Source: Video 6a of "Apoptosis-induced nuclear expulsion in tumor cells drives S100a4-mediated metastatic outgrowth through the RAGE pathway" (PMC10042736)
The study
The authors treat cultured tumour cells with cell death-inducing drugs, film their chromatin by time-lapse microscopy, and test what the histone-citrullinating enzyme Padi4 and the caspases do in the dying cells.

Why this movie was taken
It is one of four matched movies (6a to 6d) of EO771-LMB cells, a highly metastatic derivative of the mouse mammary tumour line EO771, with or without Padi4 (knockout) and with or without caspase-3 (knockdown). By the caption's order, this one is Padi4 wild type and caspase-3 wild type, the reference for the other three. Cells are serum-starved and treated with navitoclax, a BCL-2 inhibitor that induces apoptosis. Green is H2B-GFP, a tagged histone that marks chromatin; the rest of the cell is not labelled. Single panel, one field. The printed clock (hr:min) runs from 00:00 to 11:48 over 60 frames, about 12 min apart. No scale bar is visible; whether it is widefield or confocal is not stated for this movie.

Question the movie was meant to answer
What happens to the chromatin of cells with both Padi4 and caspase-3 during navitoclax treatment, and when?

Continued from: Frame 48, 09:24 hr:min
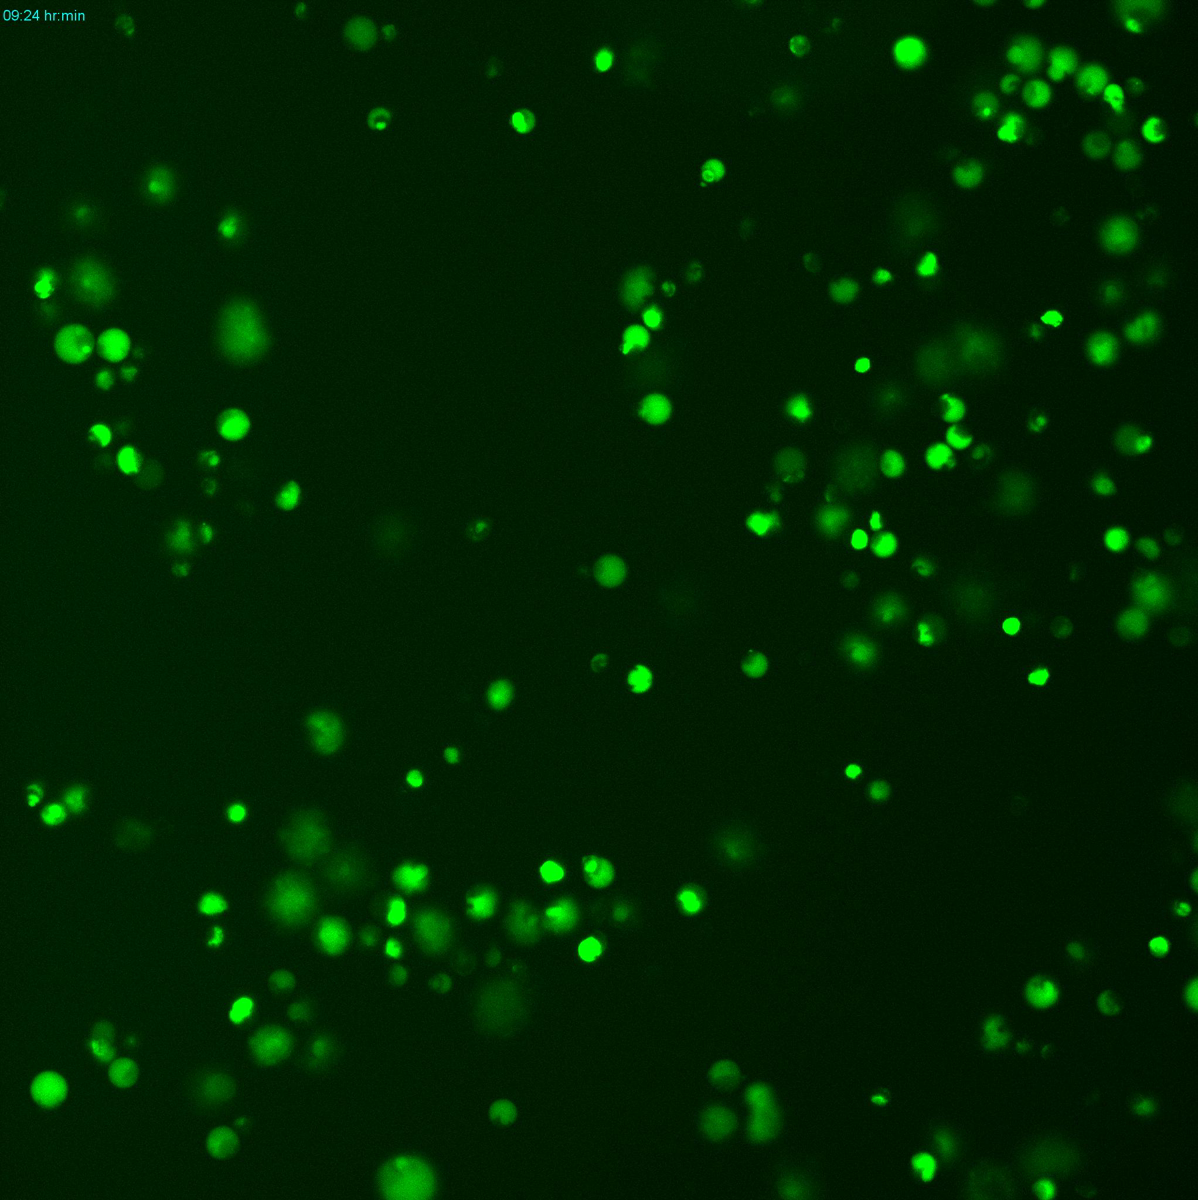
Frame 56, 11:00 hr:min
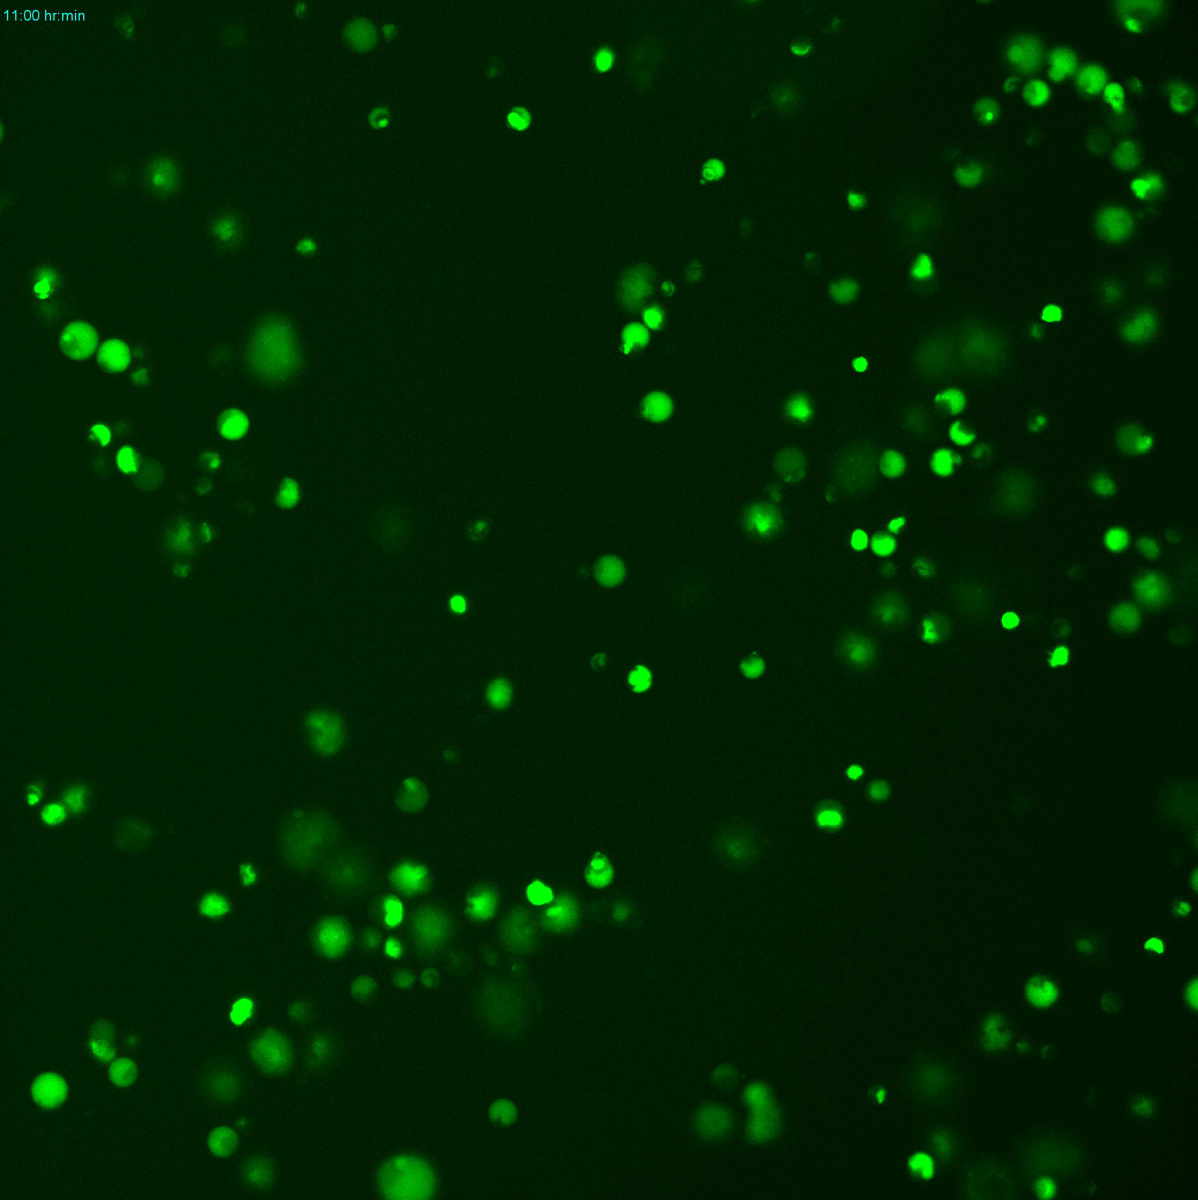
A few chromatin openings still occur this late, though loss from opened cells remains the commoner change. At the upper edge of the lower centre-left group, a small compact nucleus becomes a dimmer sphere about twice as wide, keeping one dense spot. This limits the earlier impression that new opening had stopped. Its small neighbour fades to a trace, an opened sphere at lower centre-right dims at nearly constant size, and a notched one near the top becomes a crescent. Dimming without shrinkage suggests that H2B-GFP can also leak slowly, without collapse.

A cell leaving the lower centre-left group rolls several diameters while keeping a dense band inside a faint round body, so the resistant chromatin travels with its surrounding, probably membrane-bound, remains. The large drifting sphere exits intact. The centre pair's wide member and several compact nuclei persist, so hours of navitoclax have not driven every cell to the same end state.

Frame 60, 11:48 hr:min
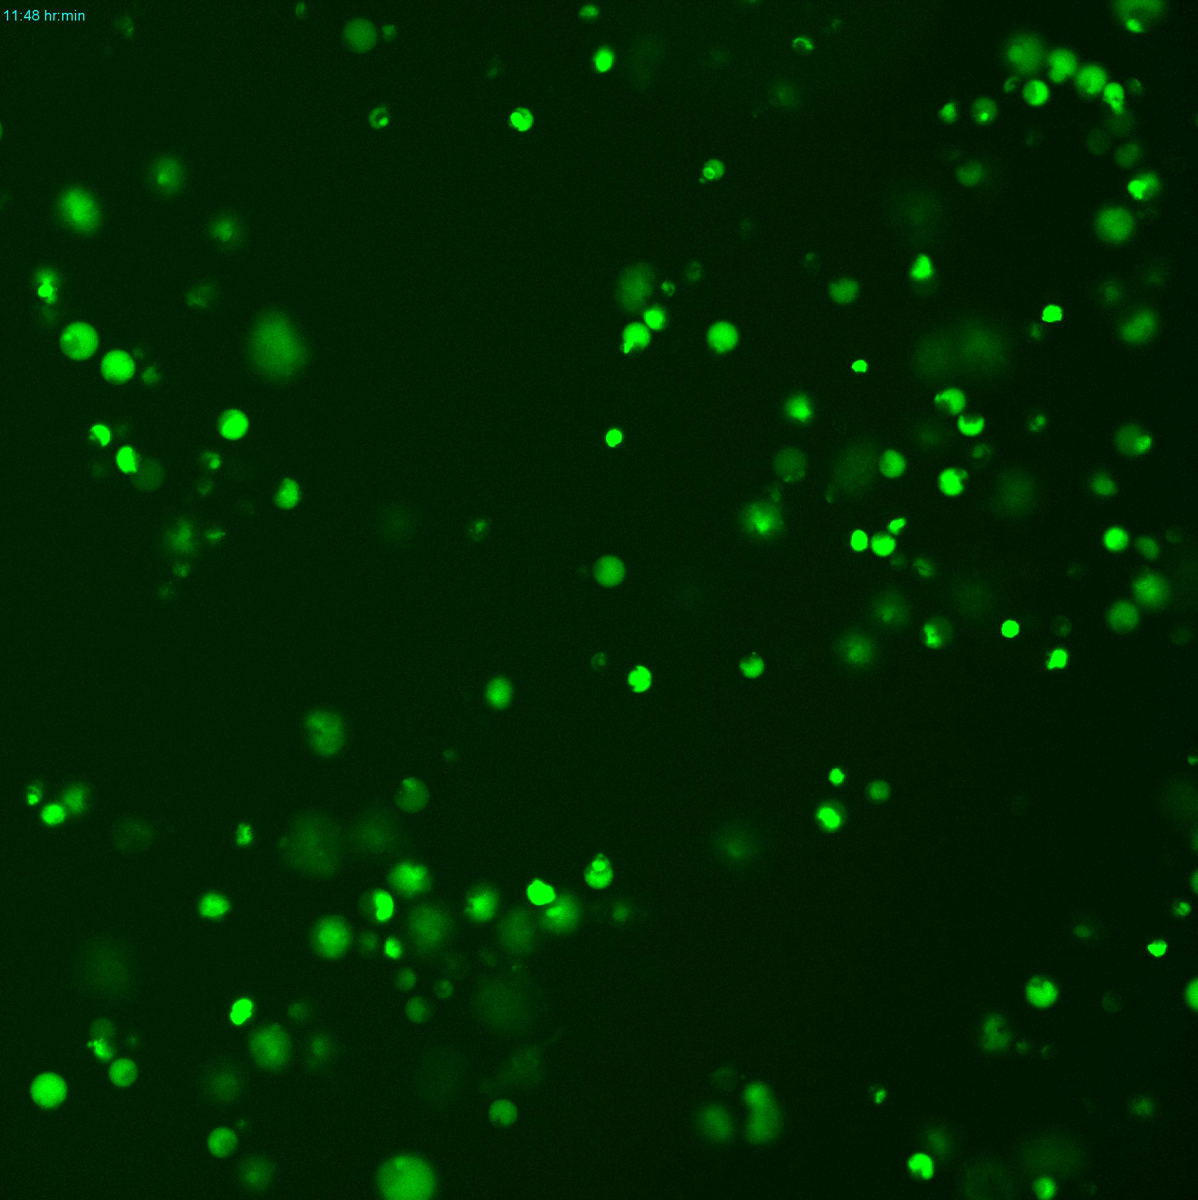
Chromatin loss from already opened cells continues to the end, and I see no compact nucleus clearly opening in this interval. In the small group at lower left, an already irregular, dense remnant becomes narrower and jagged at 11:48, fitting escape of loosened histone, though rolling could contribute. Near the top, a crescent thins further, and an opened sphere among the right-hand cells dims.

A faint, ragged mass with trailing filaments enters by 11:36 and drifts past the lower centre-left group. Its open, stringy form differs from the round, floating cells and resembles expelled chromatin, but its parent cell is not seen. The broad clouds in that group remain in place and faint, so chromatin that has lost its smooth outline can persist for hours. By contrast, a compact nucleus travels far across the centre without opening, and a large opened sphere there drifts intact, so movement alone triggers neither step.

In this Padi4- and caspase-3-bearing population, condensed chromatin can therefore reopen within the first half hour, often before losing H2B-GFP, but asynchronously and not in every cell. Some opened cells then lose histone in steps and shrink, while others spread outward. Attributing this to either enzyme needs the matched movies.

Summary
Navitoclax blocks BCL-2 proteins, and in other cells the resulting mitochondrial signal activates caspase-3, which drives chromatin compaction and nuclear break-up. At 00:00 most H2B-GFP nuclei are already small, dense or lobed, as in early apoptosis. From 00:12 individual nuclei open, often within one 12-min interval, into rounder, dimmer spheres. Tracked spheres widen and dim while nearly keeping their total signal, so the chromatin loosens inside a boundary, many keeping a dense cap or dark notch. From about 02:00 opened cells end in two ways. Some lose about 25–40% of their H2B-GFP in a single step, compact what remains, then lose most of the rest, probably as histone escapes through a failed membrane. Others lose their smooth outline and spread into a broad cloud, first by 02:12; clear cases start at 04:48, as a one-sided fan, and at 05:36, 07:24 and 09:00. Free filaments or sheets also drift past at 02:00, 06:48 and 11:36. Some spheres and compact nuclei persist to the end. Padi4 may drive the loosening, but its activity is not visible here.

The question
The movie answers this largely. Condensed chromatin reopens: compare 00:00 with 01:48. Cells open asynchronously, with over half of the detected openings before 01:48 and stragglers up to about 10:00. Later loss or spreading is clear in 04:24, 06:12, 07:48 and 09:24. Histone-bearing material visibly leaves the former outline of some cells; the fan and the clouds form beside neighbours that stay sharp, so focus does not explain them. That this material is DNA, and that it crosses the plasma membrane, remains inferred, because neither is labelled. When condensation began is unknown, since it preceded filming.

The matched fields fit roles for both enzymes. Without Padi4 (6c, 6d) most nuclei shrink, fragment or stay compact, although some smooth spheres still form. With caspase-3 knocked down (6b) many nuclei open, but mostly after about 04:00. These are single fields with different brightness and cell density, so the comparison is only suggestive. In other apoptotic tumour cells, Padi4-dependent histone citrullination leads to nuclear expulsion, and citrullination needs extracellular calcium in one line tested (PMC12317086).

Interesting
Many opened spheres keep a crisp dark notch. Histone may fill the dead cell except where packed organelles or a vacuole exclude it. The notch is well supported; its cause is a guess. Membrane, mitochondrial and lysosomal dyes with confocal stacks would identify it.

The ending cells differ in how much chromatin they keep. In stepwise loss the signal drops within one interval, stays flat for about an hour while the body narrows, and drops again; the centre pair's left member, a large sphere in the left cluster and an isolated cell beside it share the drop and the compaction, and two of these three show the second drop by 04:24. Clouds instead keep most of their signal at first. Rupture may release soluble histone in the first case and swelling chromatin in the second, as chromatin swelling breaks the membrane in neutrophils (PMC6138659). I am confident of the two courses but not of the mechanism. An impermeant DNA dye, a membrane marker, DNase and z-stacks would test it.

Cells differ greatly in timing: the centre pair's wide member keeps its signal to 11:48, which also shows that bleaching is minor, while its partner collapsed by 04:24. Some compact nuclei never open. Calcium entry or Padi4 level may set a threshold; this is speculative. Filming calcium and caspase-3 reporters, then staining the same cells for citrullinated histone H3, would test it.

